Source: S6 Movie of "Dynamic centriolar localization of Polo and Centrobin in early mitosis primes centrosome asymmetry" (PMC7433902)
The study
The authors image neuroblasts, the neural stem cells of the Drosophila larval brain, and ask how the centrosomes containing the older (mother) and younger (daughter) centriole come to differ, and whether this matters for their microtubule-organising (MTOC) activity. They tag, remove or mislocalise centriolar proteins, including the mitotic kinase Polo.

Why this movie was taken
It is the nanobody-trapping test for Polo. One larval neuroblast, imaged live by spinning disc microscopy, expresses Polo::EGFP from the endogenous locus (green), the microtubule marker mCherry::Jupiter (white), and PACT::vhhGFP4, an anti-GFP nanobody fused to the centriole-targeting PACT domain, meant to trap Polo mainly on the mother centriole. worGal4 drives the UAS lines in neuroblasts. Single merged panel. Clock in hh:mm, 00:00 = telophase; frames about 3 min apart, from -00:06 to 00:57. Red and blue arrows: centrosomes inherited by the neuroblast and by the ganglion mother cell (GMC). Scale bar 3 µm.

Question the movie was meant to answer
With Polo tethered this way, what are the MTOC activity and position of the centrosomes between divisions, and how is the spindle oriented?

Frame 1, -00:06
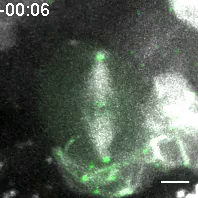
The neuroblast is a stem cell that divides asymmetrically, renewing itself at the apical side and budding a small GMC basally. In wild-type neuroblasts, other work shows that the centrosomes diverge after division. The one with the daughter centriole keeps pericentriolar material, stays an active MTOC tethered to the apical cortex, and so fixes one pole of the next spindle (PMC10074082). The one with the mother centriole sheds Polo, falls silent, wanders, and matures again only near mitosis, when it moves to the basal side. Here the nanobody should hold Polo on the mother centriole, testing whether shedding Polo is what silences it.

At present the cell is in mitosis, probably late metaphase or just entering anaphase. Jupiter marks a bipolar spindle about 11 µm long, aimed at the cluster of smaller cells below, probably earlier progeny, so the basal side likely lies there. Polo is concentrated about equally at both poles. A fainter Polo band crosses mid-spindle, near a dip in microtubule signal, probably kinetochores on aligned chromosomes. Both centrosomes normally carry Polo in mitosis, so this frame cannot yet reveal the effect of trapping; interphase will.

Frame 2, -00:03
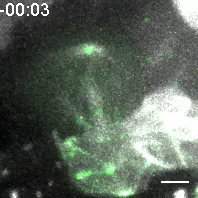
The neuroblast has gone through anaphase and is dismantling its spindle as it approaches telophase, consistent with the clock. The dense microtubule bundles of the two half-spindles are gone, leaving a thin, faint Jupiter strand, probably central spindle, running basally from beneath the apical pole. Polo no longer forms a single mid-spindle band; patches now lie across the cell nearer the basal side. These probably mark Polo moving from kinetochores to the central spindle and furrow region, where it is known to promote cytokinesis. Their basal offset fits a division that leaves most of the cell to the stem cell, though a furrow is not clearly visible.

The apical centrosome keeps bright Polo beneath the apical cortex, and Jupiter spreads sideways around it as a flattened cap, so it is still organising microtubules. The basal centrosome cannot be picked out confidently among Polo spots in neighbouring progeny. Trapping therefore still cannot be judged: mother and daughter centrioles have not visibly separated.

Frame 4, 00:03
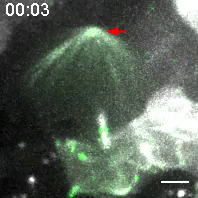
The neuroblast is completing cytokinesis while its retained centrosome builds an interphase microtubule array. Between the two daughters, the faint midzone strand condensed by telophase into a dense Jupiter bundle about 5 µm long, which then thinned and shortened to about 4 µm. Polo flanks its middle, consistent with a contractile ring squeezing the central spindle toward a midbody, although no membrane is labelled. The bundle's basal position supports the unequal division inferred earlier.

At the apical side, the centrosome marked as neuroblast-inherited has moved more than 2 µm apically since telophase, and now lies about 11 µm from the middle of the bundle instead of 8, probably pressed against the cortex. Long microtubule arms sweep from it down both sides of the cell, so its MTOC activity has survived mitotic exit. Polo has become less focal there and also follows these arms. In other Drosophila cells the microtubule-associated protein Map205 recaptures Polo on microtubules at mitotic exit and inhibits it (PMC11682627), which may explain this. Only one apical focus is resolvable, so whether trapped Polo keeps the mother centriole active remains open; persistent apical activity is also expected in wild type.

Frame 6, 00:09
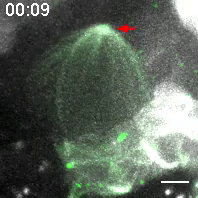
The neuroblast and its newborn GMC are finishing separation while the stem cell enlarges its interphase microtubule array. The central spindle tilts and shortens to a stub with Polo concentrated toward one end. By 00:09 little Jupiter remains beside a compact Polo body about 1 µm across, displaced sideways along the boundary between the daughters. This is probably the midbody, with Polo retained by central-spindle partners as microtubules disassemble. Final abscission cannot be judged without a membrane marker. The tilt may reflect the daughters shifting against each other or uneven furrow closure.

The retained centrosome stays at the apical cortex, rich in Polo and Jupiter. Its microtubule arms now curve nearly to the basal side around a darker interior, probably the re-forming nucleus. This longer reach indicates continued MTOC activity, although Jupiter reports microtubules, not nucleation itself. The apical focus is still single, so mother and daughter centrioles remain unresolved and the trapping test is undecided.

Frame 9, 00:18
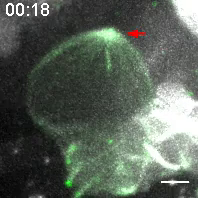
The neuroblast has settled into interphase with its MTOC still active at the apical cortex, eighteen minutes after telophase. The inner microtubule arms seen at 00:09 have faded, and Jupiter and Polo now outline mainly the cell periphery. Probably the re-forming nucleus is swelling and pressing microtubules outward as the stem cell rounds up, its apical peak flattening into a smooth dome.

A straight Polo-bearing rod nearly 3 µm long now points inward from the apical focus. Fainter strands appeared nearby earlier, so it is most likely a microtubule bundle, perhaps along the nuclear surface. It lacks a distinct Polo focus at its tip, so it is not evidence of a departing centriole.

The Polo body between the daughters shrank steadily to a small dot, consistent with midbody remodelling or loss; leaving the focal plane is also possible. Apical Polo and Jupiter stay strong in one broad focus, which could hide two unseparated centrosomes. The trapping test remains undecided.

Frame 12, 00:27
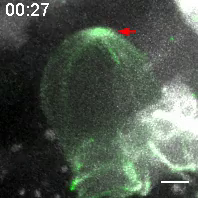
The neuroblast keeps its apical MTOC active through mid-interphase and now appears to cage its nucleus in microtubules. Polo and Jupiter stay concentrated at the apical cortex. Their focus tightened to just under 3 µm by 00:24 and is a flat plate a little over 3 µm wide at 00:27, no broader than at 00:12-00:15, so the MTOC fluctuates in width rather than steadily spreading. Faint strands fan from it around an ovoid dark interior, probably the nucleus, set inward from the cell edge. The Polo-bearing rod persists but swings from pointing straight inward to lying obliquely along this dark region, supporting a bundle on the nuclear surface. The inner arms I described as fading were therefore probably rearranged or out of focus, not simply lost.

Below, strands rich in Polo and Jupiter increasingly outline a small cell, probably the GMC. The tiny Polo dot between the daughters seems to shift sideways along their border; it could be a midbody remnant or a GMC centrosome.

The plate could hide two adjacent centrosomes, as expected if trapped Polo keeps the mother active, but a silent, unseen mother also fits. Breadth alone cannot decide, because the apical focus in the study's untethered Polo::EGFP control is often 2-3 µm wide too.

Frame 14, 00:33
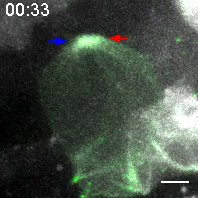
The neuroblast now appears to hold both centrosomes together as one active MTOC at the apical cortex. From 00:30 the authors mark the future GMC centrosome on one flank of the apical plate and the neuroblast centrosome on the other. I still see only a single plate about 3 µm wide, so their pairing probably comes from tracing the centrosomes back from later separation. If so, the silent, wandering mother I left open becomes less likely, and trapped Polo would be keeping both centrosomes active and anchored, unlike wild type.

The plate thickens and gains Jupiter relative to Polo, while the long arms change: a straight strand reaches inward at 00:30, then it and most of the nuclear cage disappear into diffuse signal by 00:33. The cell also becomes slightly shorter and rounder. The stem cell may be starting to concentrate microtubules at its centrosomes before mitosis, but a focal shift could also hide the arms, and no spindle has formed.

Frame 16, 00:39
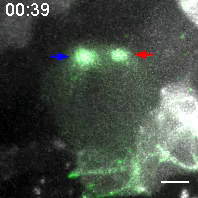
The neuroblast now splits its apical MTOC into two active centrosomes, probably as it enters prophase. At 00:36 the plate widens and shows two faint lobes, and three minutes later there are two separate foci about 3.6 µm apart, each rich in Polo and Jupiter. That rapid split suggests motor-driven separation, probably by kinesin-5 and dynein, which separate centrosomes in other cells. A few arms fan inward again at 00:36, so their absence at 00:33 was brief or focal; most are gone once the foci part.

Because both foci emerge from one plate, a silent mother centriole roaming elsewhere is now unlikely, at least late in interphase. In the study's untethered Polo::EGFP control, the second focus instead first appears deep in the cell, 8-9 µm from the apical one. Here the future GMC centrosome, presumably carrying the mother centriole, is the larger focus and still has a faint arm reaching inward, as expected if trapped Polo keeps it active.

The pair lies about 1.6 µm farther inward and the apical dome has flattened, perhaps through mitotic rounding, though a focal shift could contribute. The centrosomes sit side by side, roughly perpendicular to the previous spindle axis, so a spindle built along this line would be misoriented unless it rotates.

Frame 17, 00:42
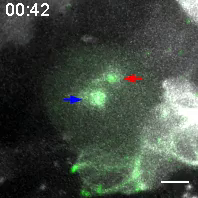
The neuroblast has moved both active centrosomes off the apical cortex and is turning the axis between them, probably as spindle assembly begins. The future GMC centrosome travels about 4.6 µm inward and the neuroblast centrosome about 2.5 µm, while the progeny below barely shift, so this is mostly movement within the cell. Their joining line swings from perpendicular to within roughly 35° of the previous spindle axis, with the future GMC centrosome on the basal side. The misorientation I raised is therefore already being corrected, perhaps by cortical dynein pulling on astral microtubules.

The foci look closer together, about 2.7 µm instead of 3.6 µm; a pair tilted in depth would explain this better than true re-approach. A faint Jupiter arc links them, perhaps an early spindle or microtubules over the nucleus. The dark nuclear interior is no longer distinct, which fits nuclear envelope breakdown or a changed focal plane. The future GMC centrosome remains the larger, with more Polo, while its partner has a compact Polo core within a Jupiter halo.

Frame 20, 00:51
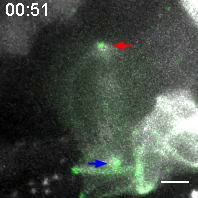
The neuroblast has corrected its spindle axis, aligned its chromosomes and entered anaphase. In the first three minutes the future GMC centrosome travels about 5 µm basally while its partner moves under 2 µm apically, so the basal-bound centrosome does most of the turning. The poles are then 8.7 µm apart, nearly along the apical-basal axis. Polo dots, some paired, scatter between them and are probably kinetochores in prometaphase, which implies that the nuclear envelope has opened.

By 00:48 those dots have gathered into one Polo band midway between two dense Jupiter half-spindles, with the poles 10.3 µm apart. It is the same arrangement as at -00:06, so the chromosomes have probably congressed to a metaphase plate; the weaker Polo suggests that it is already declining at attached kinetochores. At 00:51 the half-spindles fade and the band breaks up while the poles reach 12.6 µm apart, consistent with anaphase elongation. The earlier excess of Polo on the GMC centrosome had already gone by 00:45.

Trapped Polo therefore seems to disturb interphase centrosome position without preventing a correctly oriented division: the large late rotation, probably cortical dynein pulling astral microtubules toward polarity cues, restores alignment within about 10°.

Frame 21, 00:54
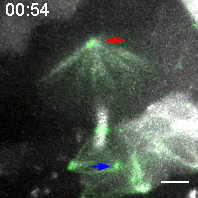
The neuroblast is now in telophase, completing a second asymmetric division about 54 minutes after the first. In three minutes, the diffuse midzone microtubules have condensed into a dense Jupiter bundle about 4 µm long. Polo concentrates at its middle and bulges slightly on either side, consistent with a furrow compacting the central spindle, probably through Polo's known role in promoting cytokinesis. That Polo zone lies about 9 µm from the apical centrosome but only 4 µm from the basal one, so the daughters will be unequal. The bundle runs nearly apical-basal, supporting the corrected orientation.

The poles separate only slightly more, but their MTOCs now differ. The neuroblast centrosome rapidly rebuilds its interphase array, sending Polo-bearing microtubule arms, some about 6 µm long, down both flanks. The GMC centrosome keeps a compact Polo dot but loses about half of its Jupiter halo and shows no comparable array. Residual Polo therefore does not guarantee a large array, although the small daughter's microtubules could lie out of focus. This difference may be normal, since no clear GMC array shows after division in the study's wild-type control either.

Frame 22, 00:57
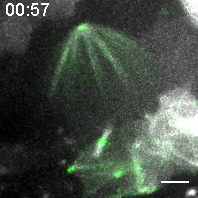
The neuroblast is closing its second cytokinesis and re-forming the apical array it built after the first division. Its centrosome moves about 2 µm farther apically, as at 00:03, probably drawn to the cortex as the stem cell rounds out. Several distinct Polo- and Jupiter-bearing arms fan from it, the longest nearly 8 µm, so MTOC activity again survives mitotic exit.

The central spindle shortens from about 4 to 3.5 µm and tilts by 20-25°. Polo, which bulged on both sides, is now one compact body across its middle, consistent with a closing furrow forming a midbody; abscission is not shown. The Polo dot continuous with the GMC centrosome keeps about the same signal and lies nearly 1 µm deeper in the GMC, still without an obvious Jupiter array.

Over the cycle, trapped Polo accompanies an apically paired, active MTOC before mitosis, followed by a late rotation that restores spindle orientation. The movie ends before the newly inherited centrioles can separate, so it cannot show whether the pairing recurs.

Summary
The neuroblast renews itself by dividing unequally, and its apical centrosome normally anchors the next spindle axis. A bipolar spindle (-00:06) gave way to an unequal cytokinesis around 00:00-00:09, with Polo moving from the spindle middle to a compact midbody-like mass. The retained centrosome moved to the apical cortex by 00:03 and kept a Jupiter-marked array there that reached around the probable nucleus (00:03-00:27). Polo and Jupiter stayed concentrated in this broad focus, whose width fluctuated around 3-4 µm. The authors mark both centrosomes within it from 00:30. It split into two active foci by 00:39, initially side by side, roughly perpendicular to the previous spindle. Both foci left the cortex by 00:42 and rotated, and the future GMC centrosome moved about 5 µm basally by 00:45, when probable kinetochores were scattered between the poles. They had gathered mid-spindle by 00:48, and anaphase was under way at 00:51 on a nearly apical-basal axis. By 00:54-00:57 a second unequal cytokinesis was in progress, and the neuroblast centrosome had rebuilt its apical array.

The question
Largely answered for this cell. With Polo tethered, MTOC activity persisted at the apical cortex throughout interphase (00:09-00:33), and both centrosomes emerged from that site as active foci (00:36-00:42). This suggests that the mother-containing centrosome stayed active and apical instead of falling silent and wandering. The study's companion movies support this. Without the nanobody, Polo::EGFP shows the second focus first appearing 8-9 µm from the apical one at 00:42, already near the future spindle axis. With the same nanobody but Asl::GFP as its target, the mother still leaves the apex, so the nanobody alone is not the cause. A GFP::Polo transgene with the nanobody repeats the apical pairing. Spindle orientation was nonetheless normal: the initially misplaced axis rotated at 00:42-00:45, and division ran within about 10° of the previous axis (00:45-00:57). Before 00:36 the two centrosomes cannot be resolved, and the untethered control's apical focus is often 2-3 µm wide too, so the activity of each one is inferred. Centriole age and trapping are not labelled, and each condition is one cell here.

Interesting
1. The future GMC centrosome was larger and richer in Polo at 00:39-00:42, but the excess had gone by 00:45. In the untethered control at 00:45-00:48 the apical centrosome was the larger. Trapped Polo may speed the mother's maturation, with its partner catching up. Confidence is low, because focal depth and saturated signal could contribute. Pericentriolar material such as Cnn could be measured in three dimensions alongside a mother-centriole marker.

2. The GMC centrosome kept Polo at 00:54-00:57 but showed no obvious array, while the neuroblast centrosome grew arms up to 8 µm long. The wild-type control's GMC shows no clear array either, so this may be normal silencing that Polo cannot prevent without apical cues or enough pericentriolar material. Confidence is moderate to low, since the array could lie out of focus. Imaging γ-tubulin and growing microtubule ends in both daughters would test this.

3. Polo decorated the interphase arms (00:03-00:27 and 00:57). The untethered control shows the same, so trapping is not needed for it. Map205, which holds and inhibits Polo on microtubules in interphase and cytokinesis in other Drosophila cells (PMC11682627), may do so here, perhaps as a reservoir. The association is clear, but its function is a guess. Imaging Polo::EGFP in Map205 mutants would test it.

